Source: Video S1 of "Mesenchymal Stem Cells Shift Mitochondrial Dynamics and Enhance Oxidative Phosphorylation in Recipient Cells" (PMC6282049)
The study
The authors grow human skin fibroblasts, from patients with mitochondrial DNA mutations or from healthy controls, in contact with human bone marrow-derived mesenchymal stem cells (MSCs), and examine mitochondrial shape and mitochondrial DNA. A separate part of the study uses mice.

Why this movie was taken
It is the live-imaging part of the co-culture work. Fibroblasts were labelled with MitoTracker Deep Red (mitochondria, shown red) and PicoGreen (nuclear and mitochondrial DNA, shown green). MSCs were labelled separately, before being added, with MitoTracker Red CMXRos (mitochondria, shown teal). The two cell types were plated in equal numbers on glass-bottom dishes; the methods say co-cultures were imaged live after 8 h together. Confocal microscopy, described as single planes; one panel, 25 frames. Whether these fibroblasts come from a patient or a control is not stated. No clock or scale bar is visible in the supplied frames, and the frame interval is not given.

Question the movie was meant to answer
Where is each cell type's mitochondrial label during co-culture, and does any of it pass between cells or not?

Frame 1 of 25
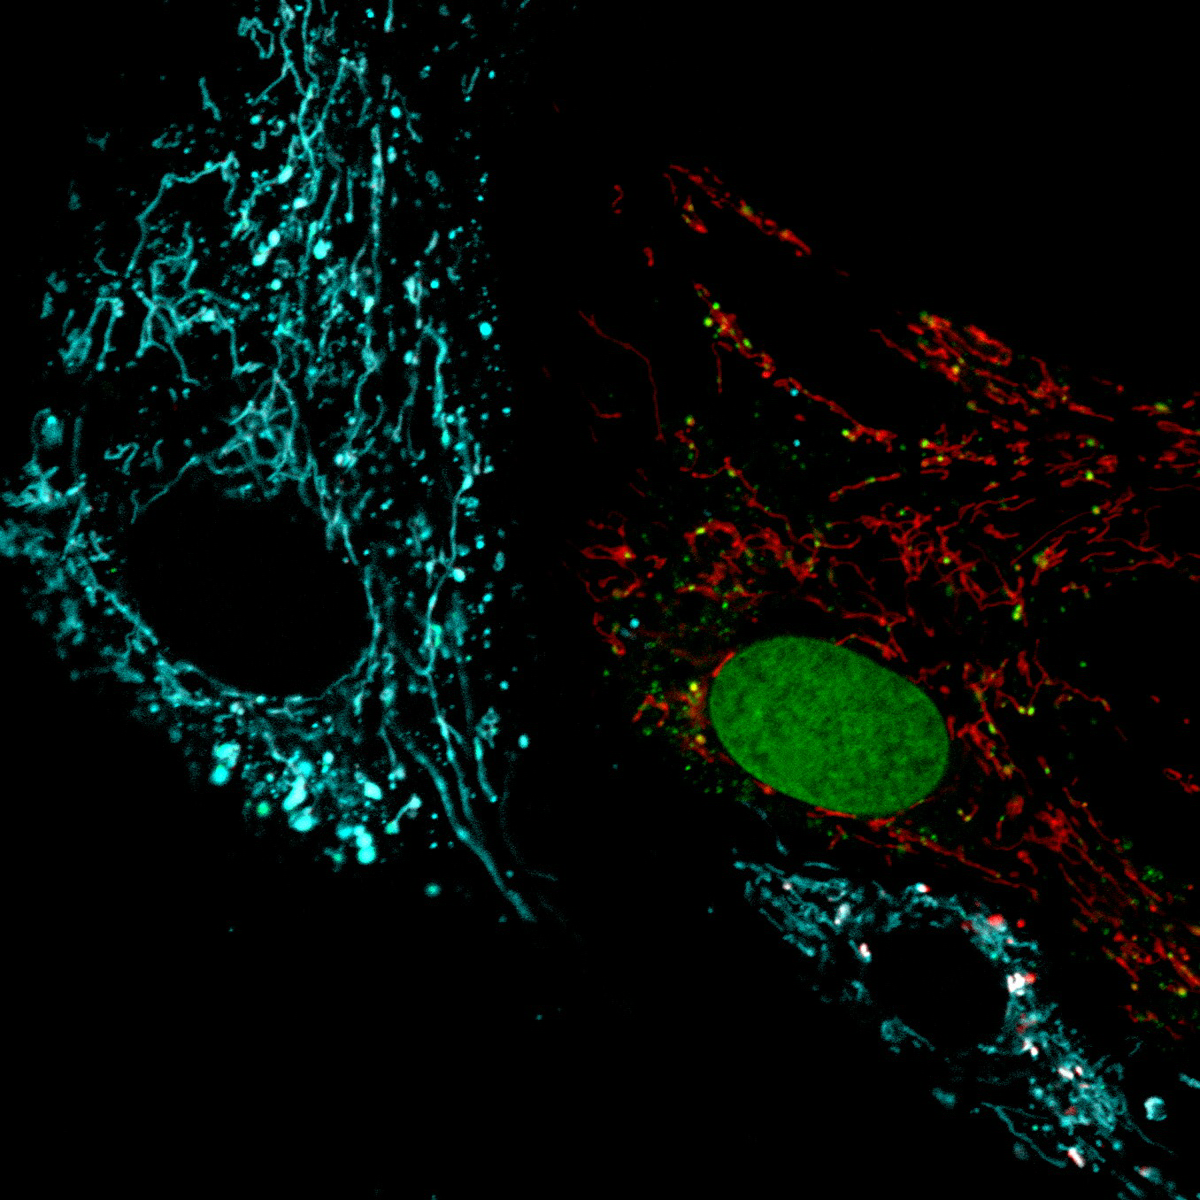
Two cell types share this dish, each carrying mitochondria stained before they met, so any label found in the wrong cell becomes a clue to exchange. MitoTracker dyes enter mitochondria driven by the inner-membrane potential and are then largely retained, but in other co-cultures both CMXRos and Deep Red have also passed to neighbours without mitochondria (PMC13030966). PicoGreen binds DNA. Mitochondria normally divide, fuse and travel along microtubules, and they or their fragments can also pass between cells through nanotubes, vesicles or engulfment.

The fibroblast shows its PicoGreen-filled nucleus and a spread of thin Deep Red tubules, many carrying DNA puncta that are probably mtDNA nucleoids. The large neighbouring MSC keeps long, branched CMXRos tubules around an unstained nucleus, along with many bright round bodies that could be fragmented mitochondria or dye-loaded vesicles. Both networks look largely filamentous, with no general collapse.

The labels are already not fully separate. A second, smaller CMXRos-labelled cell, pressed against the fibroblast, contains compact Deep Red bodies, most overlapping CMXRos and a few Deep Red alone. A few CMXRos specks lie within the fibroblast's territory, and a faint CMXRos thread runs from the smaller MSC to a short filament at the fibroblast's edge. The large MSC also shows a weak Deep Red-channel signal that follows its CMXRos network, as bleed-through or leaked dye would. Relative to CMXRos, the smaller MSC's brightest bodies carry about three times more, so bleed-through alone does not explain them. Fibroblast material may have entered this MSC earlier, but leaked dye or overlapping cell edges remain possible, and one frame cannot show direction or route.

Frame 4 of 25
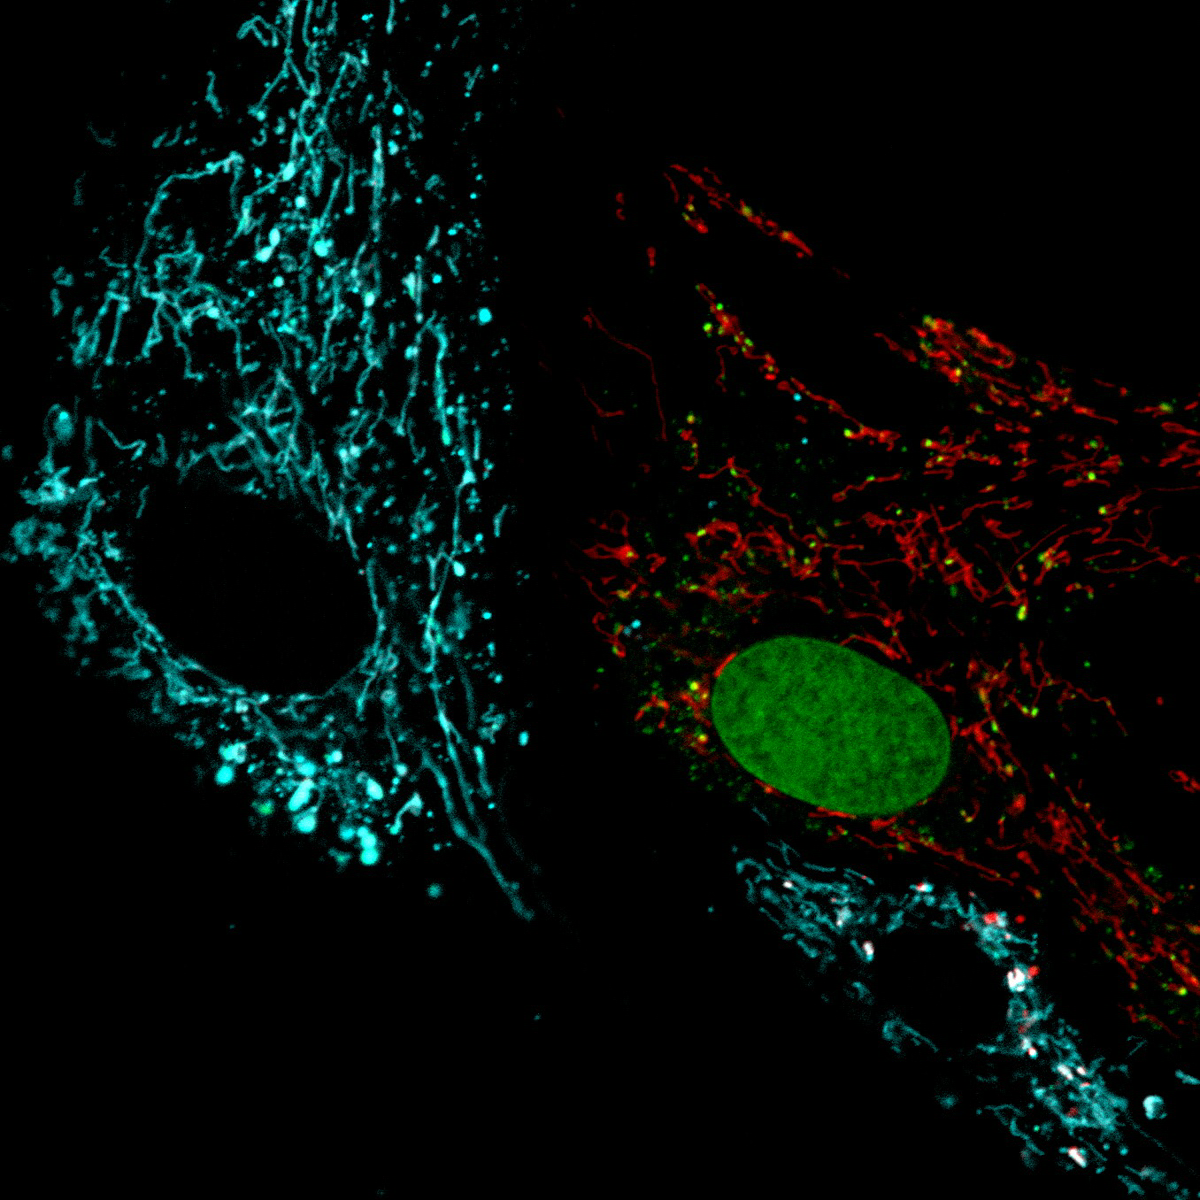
The smaller MSC loses its one visible link to the fibroblast's edge. The faint CMXRos thread that joined a tubule reaching from this MSC to the short filament beside the fibroblast is still drawn out straight in the frame before this one. It has now gone, and the MSC's tubule branches and starts to fold back while the filament stays behind. The thread was probably a stretched mitochondrion in a thin protrusion that broke, recoiled or left the focal plane. Whether the filament lies inside, under or over the fibroblast is not resolved, so this is not proof of transfer.

In the large MSC, a long CMXRos tubule arching over the nucleus loses its continuity after the first frame. A short piece is left behind, the gap persists and the main piece draws back, consistent with Drp1-type fission and recoil, although loss of focus could contribute. Nearby, a curled mitochondrion straightens into a longer zigzag, probably pulled by motors along microtubules.

The smaller MSC keeps its compact Deep Red bodies in nearly the same places beside its nucleus, so they behave as retained organelles, perhaps endosomes or lysosomes holding fibroblast material. Both MSC nuclei stay dark for PicoGreen, which argues against heavy leakage of that dye but does not exclude leakage of Deep Red. The few CMXRos specks in the fibroblast's territory also persist.

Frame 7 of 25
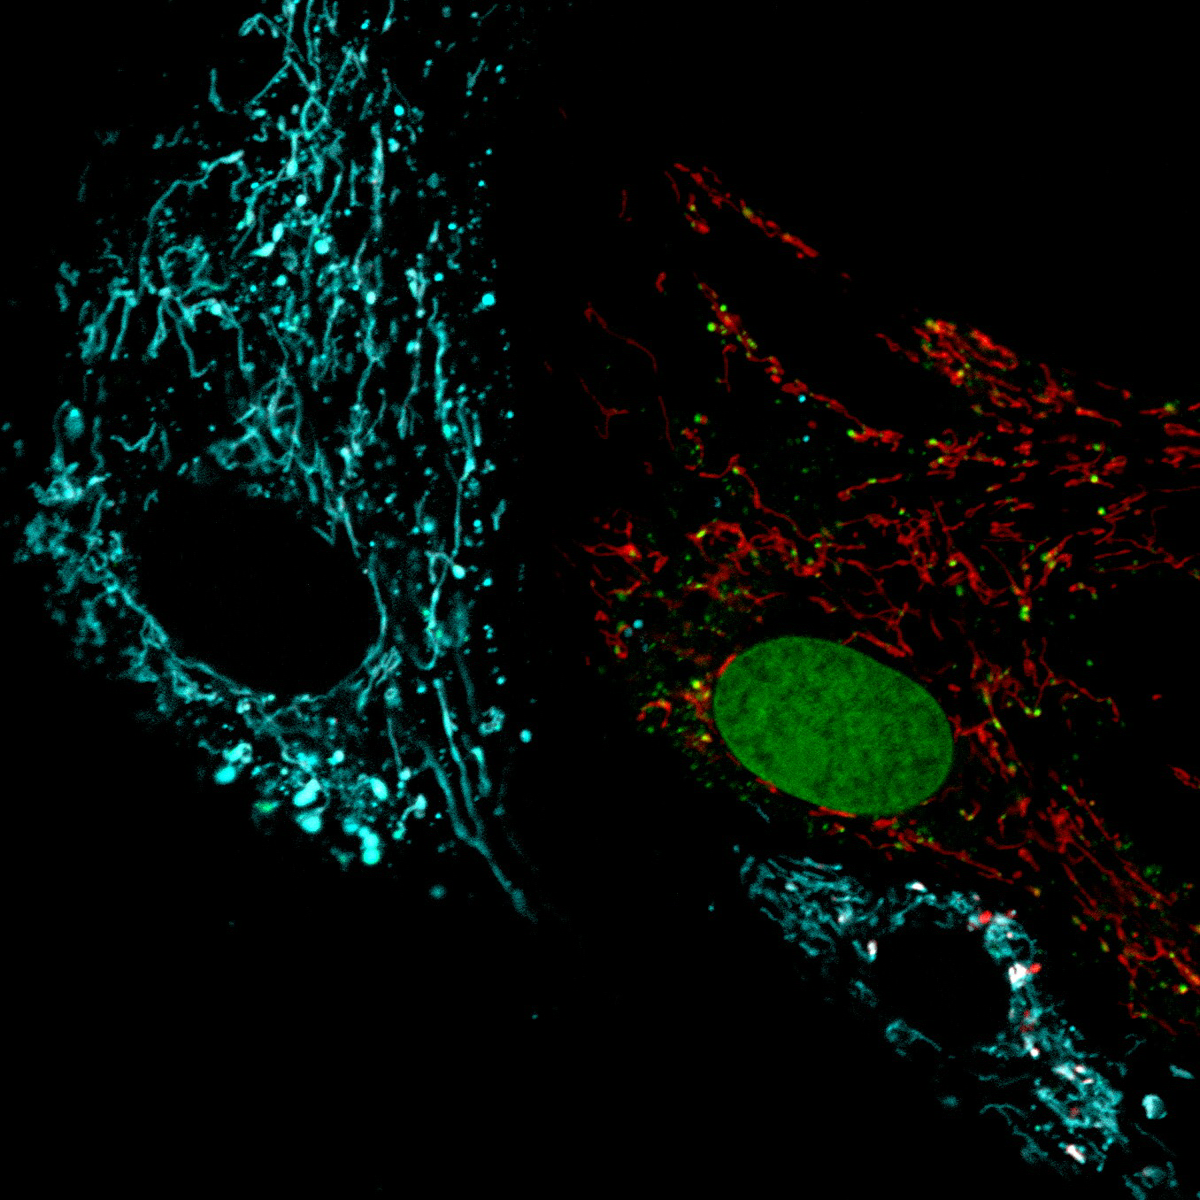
Both the large MSC and the fibroblast now break a long mitochondrion, and each cell's network stays on its own side of the boundary. Beside the MSC's nucleus, a long CMXRos tubule that ran unbroken toward the cell's tapered end has split into two. The upper piece ends in the curved branch it already carried, and the lower piece remains separate, as expected after fission, usually completed by Drp1.

In the fibroblast's thin margin facing the large MSC, the longest Deep Red tubule parts at its middle in the frame before this one, and the ends have already drawn well apart. In both cells the gap persists and the ends move separately, so flicker is unlikely, though a bend out of the focal plane could contribute. Neighbouring tubules mostly keep their length, so this looks like local turnover rather than general fragmentation.

The smaller MSC has drawn its mitochondria away from the CMXRos filament at the fibroblast's edge, leaving it isolated. Its Deep Red bodies hold almost in place, some overlapping CMXRos and some just beside it. Most Deep Red stays in these bodies; the weak signal over nearby tubules is little stronger than in the large MSC. The CMXRos specks in the fibroblast's territory persist. One PicoGreen-positive body also persists among the large MSC's round bodies; it could be acquired DNA or an autofluorescent lysosome, and its origin is unresolved.

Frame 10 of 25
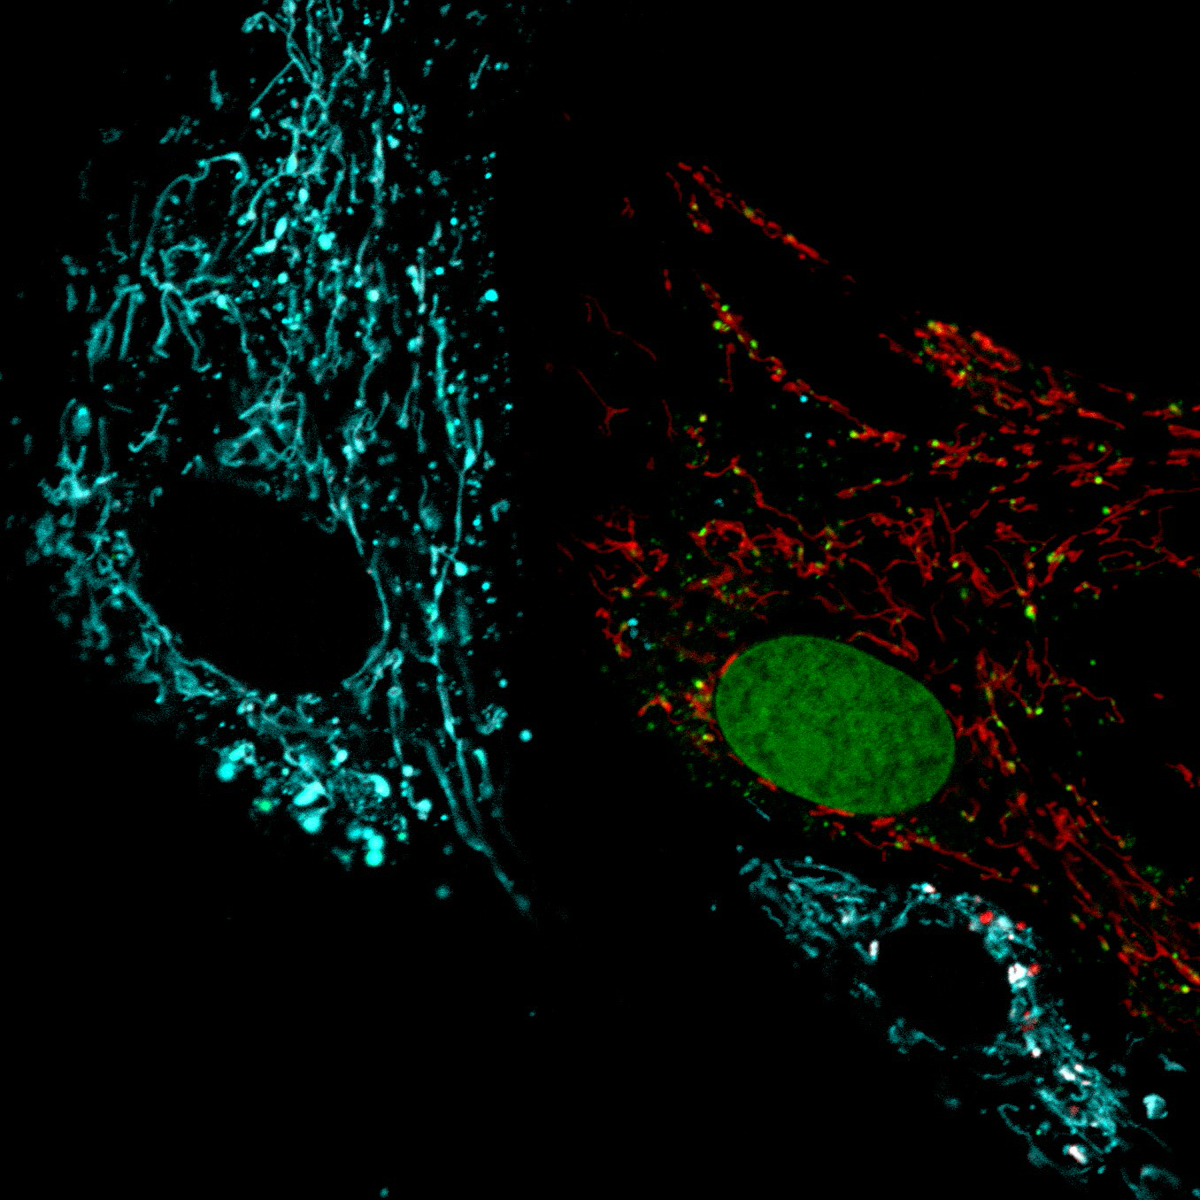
The large MSC briefly bridges the break in its long mitochondrion. The two pieces lie apart at first, then a thin CMXRos thread drops from the corner of the upper piece to the tip of the lower one in this frame, while the upper piece keeps its curved branch. Mitofusin- and OPA1-type fusion could restore such a link, and fission followed by fusion was the commonest paired sequence in HeLa cells (PMC3359327). One frame of contact could equally be touching or overlap, and no mixing of contents is shown. Above the nucleus, the zigzag mitochondrion folds and raises one arm, probably through motor pulling, without changing much in length.

The fibroblast leaves its broken margin tubule unrepaired: the two pieces stay well apart and the lower one shortens. Beside them, a branched Deep Red mitochondrion holds a thin arm out toward the large MSC but ends short of it.

Exchange has not visibly advanced. The smaller MSC keeps its Deep Red bodies, which jostle only slightly, as expected of enclosed cargo. The CMXRos specks stay in the fibroblast's territory, and the edge filament stays isolated.

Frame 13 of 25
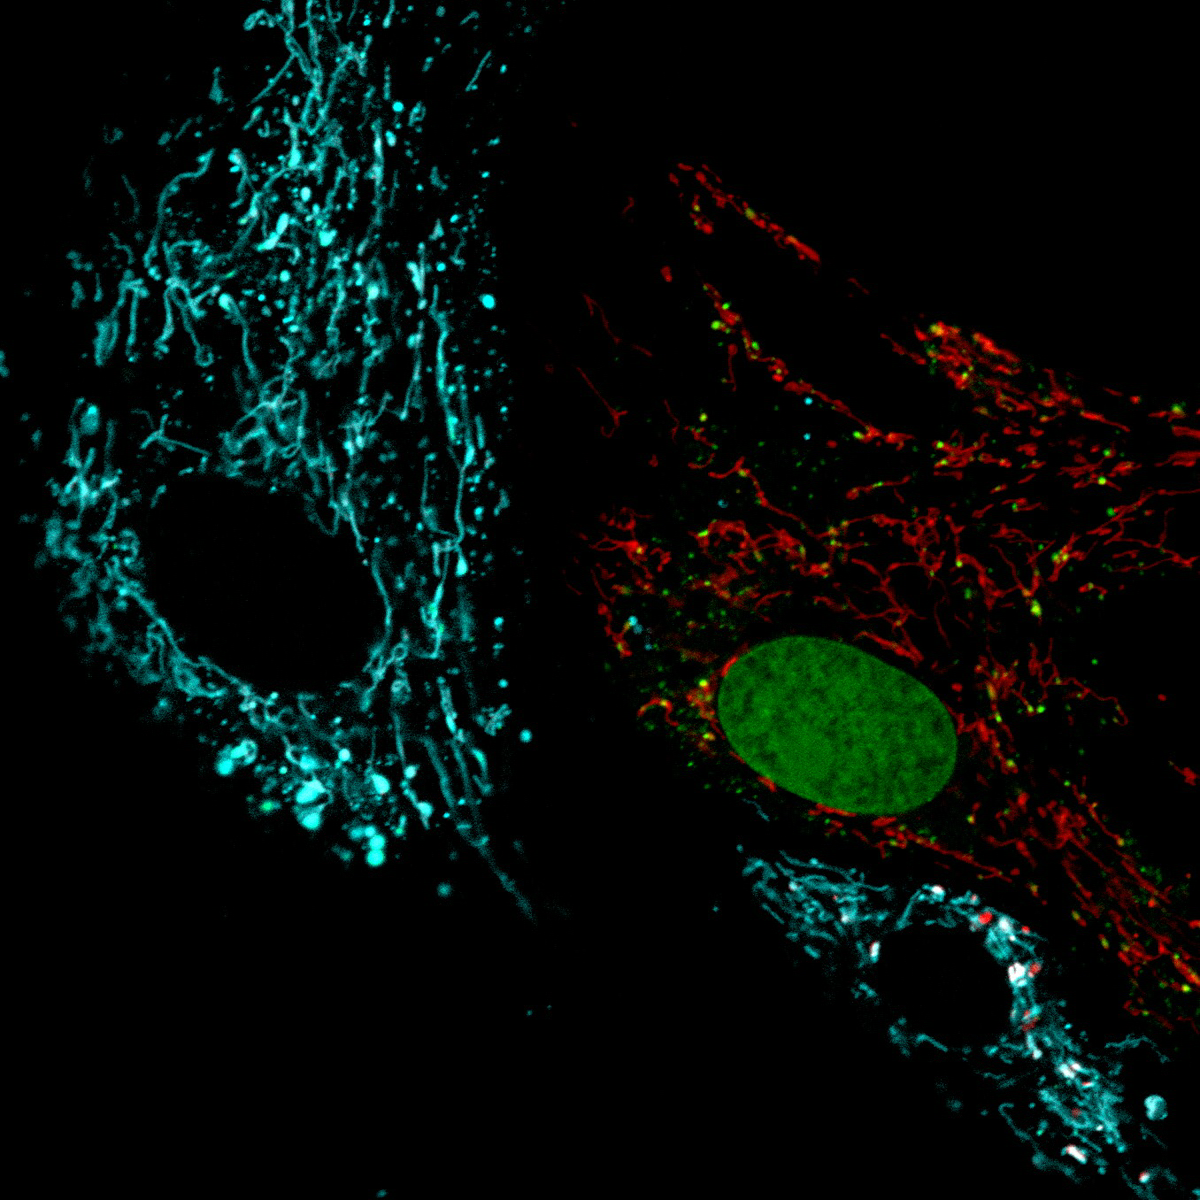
The large MSC has lost the thin bridge between its two mitochondrial pieces. The thread parted in the next frame after it formed, and the gap beside the lower nucleus has stayed open since, while the lower piece still runs toward the tapered end. Either the join was brief and fission, usually Drp1-driven, cut it again, or the ends only touched and slid apart. A single-frame contact favours touching or very short-lived fusion over stable repair. The tubule hugging the nucleus has meanwhile folded into a small ring opposite the open end.

Above the nucleus, the small branched mitochondrion quickly sends a thin, straight arm toward the perinuclear tangle and keeps it out. That is probably kinesin or dynein pulling a tip along a microtubule, a way of extending the network without making new mitochondria.

The fibroblast's broken margin tubule breaks again, its upper piece parting into two. No new transfer is evident. The smaller MSC's Deep Red bodies stay compact and nearly stationary; beside one of them, a diffuse patch carrying both dyes sharpens into a bright body, which could be packing of material or a change of focus. The CMXRos specks remain in the fibroblast's territory.

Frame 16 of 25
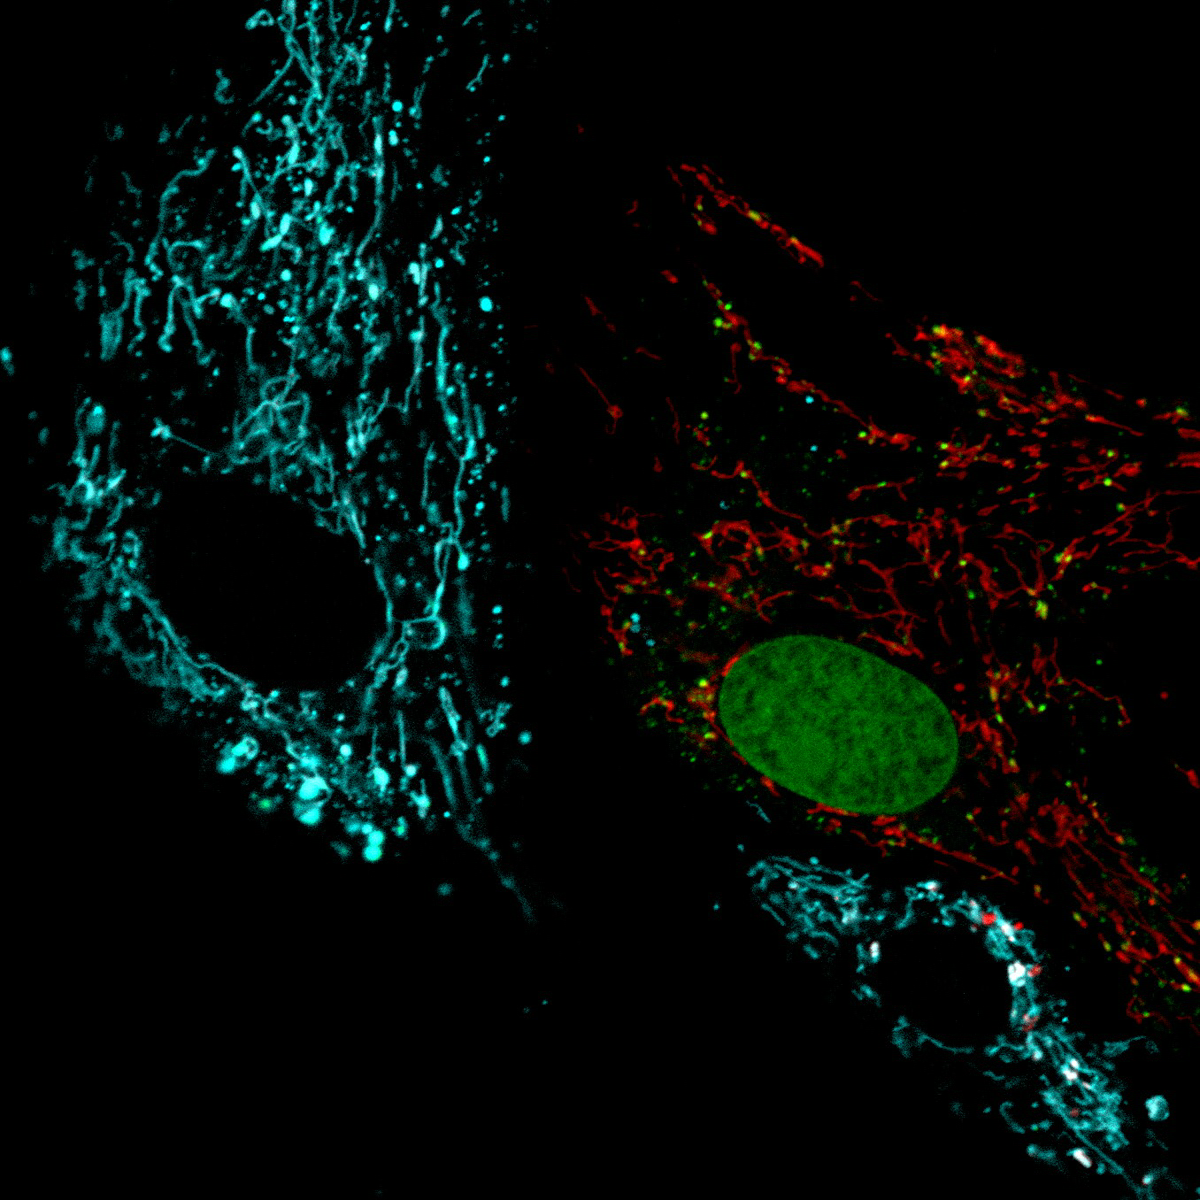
The large MSC is building a new side contact within its own network. Where the long strand facing the fibroblast had opened, its free lower end curls into a loop. A thin branch then reaches from it to the tubule hugging the nucleus, and the bridge is still there a frame later. The end has therefore turned sideways instead of rejoining its former partner. A motor probably pulled it along a microtubule, and tip-to-side fusion through mitofusins and OPA1 may follow. Contact or overlap without fusion would look the same, as no mixing of contents is shown.

The branched mitochondrion above the nucleus keeps lengthening its thin arm until it meets the perinuclear tangle, while its side arms draw in. It seems to be redistributing membrane rather than growing.

Between cells, nothing has visibly advanced: the smaller MSC keeps its Deep Red bodies beside its nucleus, and the CMXRos specks in the fibroblast's territory only shift locally.

